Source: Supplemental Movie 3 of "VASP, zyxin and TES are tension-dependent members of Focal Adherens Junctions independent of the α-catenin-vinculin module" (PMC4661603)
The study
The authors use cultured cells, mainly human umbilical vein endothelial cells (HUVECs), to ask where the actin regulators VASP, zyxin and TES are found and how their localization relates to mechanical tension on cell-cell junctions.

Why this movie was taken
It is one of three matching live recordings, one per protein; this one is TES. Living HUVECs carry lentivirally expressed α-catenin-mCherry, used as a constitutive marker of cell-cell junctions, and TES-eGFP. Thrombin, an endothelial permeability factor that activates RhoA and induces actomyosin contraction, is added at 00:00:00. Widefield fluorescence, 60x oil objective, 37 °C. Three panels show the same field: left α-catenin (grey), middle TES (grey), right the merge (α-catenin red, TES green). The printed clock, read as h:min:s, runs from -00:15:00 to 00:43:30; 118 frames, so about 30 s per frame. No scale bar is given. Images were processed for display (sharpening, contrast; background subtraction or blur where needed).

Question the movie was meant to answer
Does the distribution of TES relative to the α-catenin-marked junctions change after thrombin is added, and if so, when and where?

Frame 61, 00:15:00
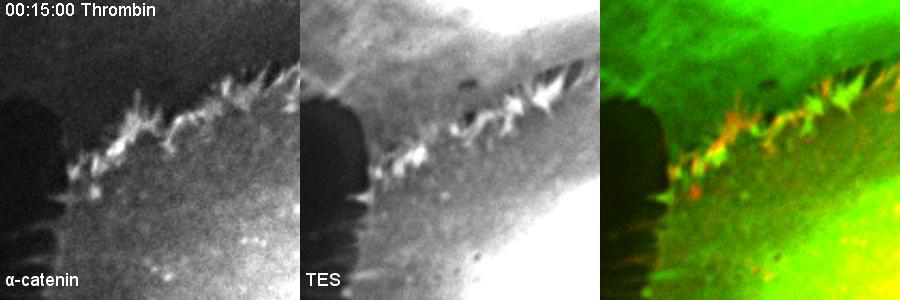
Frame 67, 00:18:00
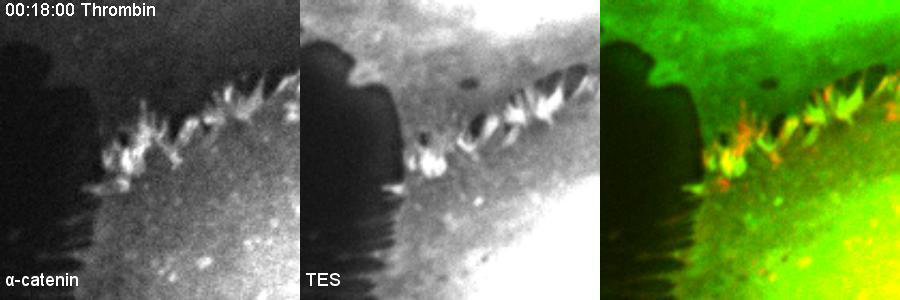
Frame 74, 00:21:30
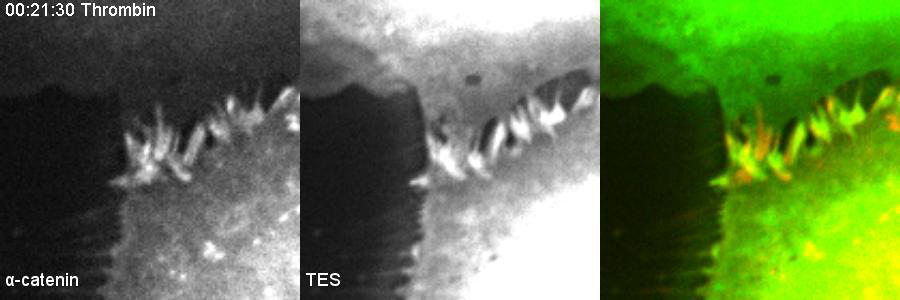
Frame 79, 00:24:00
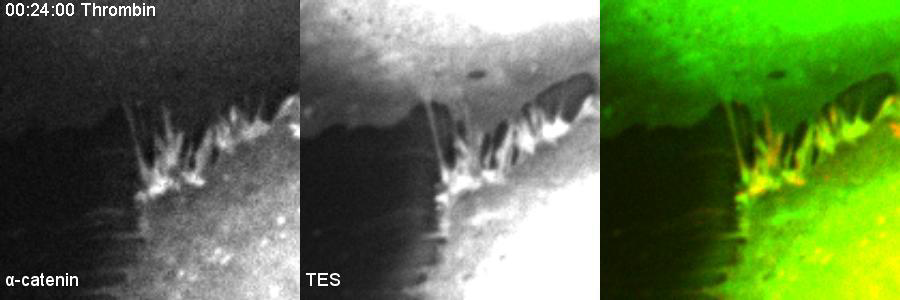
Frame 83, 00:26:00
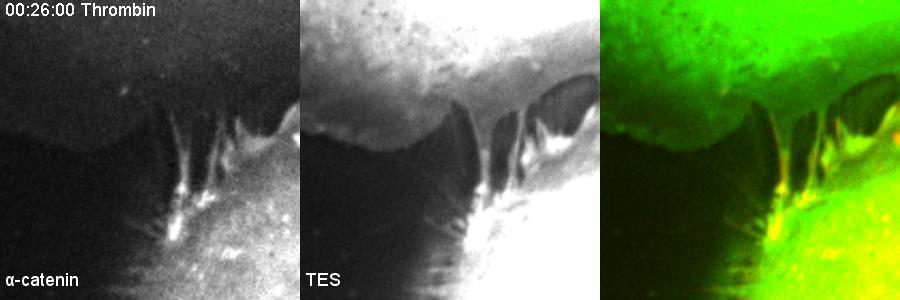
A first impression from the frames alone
A TES-rich, α-catenin-poor wedge outlives its link to the upper cell. The TES wedge sharpens into a pointed patch with little α-catenin in its centre. A thin spike from it toward the upper cell is visible around 00:21:30 to 00:24:00 and is no longer evident by about 00:25:00 as the arched gap opens. The patch stays bright to at least 00:28:30, outside the most saturated cytoplasm. This is a partial counterexample to the idea in the notes that TES fades once a strand loses load. The patch may still be stretched sideways as an anchor between concave edges, so TES may report tension within one cell's cortical actin rather than force across cadherin (inference).

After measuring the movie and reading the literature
TES-bright patch persists; loss of load unproven
One bright TES patch on a contracting endothelial cell loses its thin central thread to the neighbour and stays bright, but a second thread at its corner lengthens instead of recoiling and the TES signal is saturated, so the movie cannot show that TES outlasts the load.

After thrombin two endothelial cells pull apart and their junction breaks into strands. On the lower cell, TES gathers into a wedge. The first reader saw a thin spike from it vanish while the wedge stayed bright, and proposed that TES had outlived its load.

What the claim needs comes first. It needs a measure of tension, unsaturated TES and proof that no link remained. The first two cannot be had from this movie, and the third gave a mixed answer.

This is one wedge in one movie. The wedge and spike are real. The spike's contrast drops from about 30 to 15 between 00:24:00 and 00:24:30, and the edge beneath it loses its peak, so it had probably been pulling.

A second strand, with TES and α-catenin, rises from the wedge's left corner until 00:30:00. I first took it as a lasting link. A continuity test says otherwise: in 7 of 7 frames from 00:25:30 to 00:28:30 no path from its tip to the upper cell is brighter than empty gap. The same test finds the neighbouring strand in 5 of 5 frames and the spike in 8 of 8, the latter by a small margin at the end, so a dimmer link could be missed. A link is seen at 00:24:30, is doubtful at 00:25:00, and is seen in 3 of 3 frames from 00:29:00. The reader's 'no visible link' thus holds for about three minutes.

Yet the strand does not shorten as a released one should. It lengthens from 18 to 29 pixels while the wedge retreats. Something seems to hold its tip: an invisible link, a film or the substrate. That is inference. The wedge's right flank leaves the field and may also carry load.

The wedge is not poor in α-catenin: 1.6 to 2.0 times nearby cytoplasm in frames 54-82, though without a bright punctum. A fifth to two fifths of its TES pixels are clipped from frame 60, and the cytoplasm matches it by 00:27:00. Only about two minutes after spike loss are readable, while TES takes three to four minutes to leave when contraction is blocked (Fig. 4E-F). After the strand is lost at 00:30:30 the wedge disappears, which fits unloading, but TES near the edge was already falling and the edge spreads.

The likeliest account is load kept through other attachments, about even odds. Slow departure and lateral cortical tension remain. The paper already places TES on junction-side actin (Fig. 8) and pictures TES-bright strands (Fig. S1B); this event adds a lead, not a counterexample. VASP, zyxin and Y-27632 movies gave no comparable case on contact sheets. Cutting both strands with unclipped TES and a cytosolic marker would decide.

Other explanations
1. Slow departure: TES takes about 3-4 min to leave junctions after Y-27632 (Fig. 4E-F); the readable time after spike loss is about 2 min. Needs unclipped TES; cannot be run. 0.2.
2. The reader's idea, lateral cortical tension in one cell without force across cadherin: the concave edge and the link-free frames 82-88 fit it; α-catenin enrichment and the lengthening strand do not require it. Needs laser cuts; cannot be run. 0.15.
3. Thickness or fold: α-catenin is raised over the same shape and both channels brighten as the cell rounds. Against: in frames 54-58, with little clipping, TES is enriched 3.0-3.3 times and α-catenin 1.7-2.0 times; but the gap reference is blurred and α-catenin is no cytosolic marker. 0.1.
4. Substrate adhesion: needs paxillin; cannot be run. The patch moves about 50 px with the edge, which argues against a fixed adhesion, though stage drift was not measured. 0.05.

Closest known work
Nearest: PMC4661603 (opened, the source): tension-dependent TES at FAJs, placed on the actin side. Left as new here: only one patch whose visible strand is lost while it stays bright, without proof of unloading.
PMC4947187 (passages read): FAJs under unbalanced pulling are asymmetric, with pacsin2 at the trailing end; other protein, no rupture.
PMC2845098 (passages read): discontinuous endothelial junctions join stress fibres of neighbours and leave finger-like protrusions when one border retracts; no TES.
PMC3749209 (abstract only): paxillin and zyxin go to strained stress-fibre sites; not TES, not junctions.
PMC13575793 (abstract only): zyxin and LPP at junctions where F-actin is stable; other proteins and tissue.

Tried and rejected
My own first conclusion, that the corner strand links wedge and upper cell in all of frames 80-91: rejected after the continuity test; a check had shown only that the strand's body exists. Falling wedge/cytoplasm TES as TES loss: rejected, driven by cytoplasm and clipping. Tracker in a check after about frame 86, and the ridge search in a check: invalid, not used. Drift by registration: failed (zero shift in a dark or saturated patch, one 47.9 px jump), so the tip cannot be called fixed to the substrate. Duplicate or spliced frames: none seen; the one large jump is frame 31, thrombin addition.

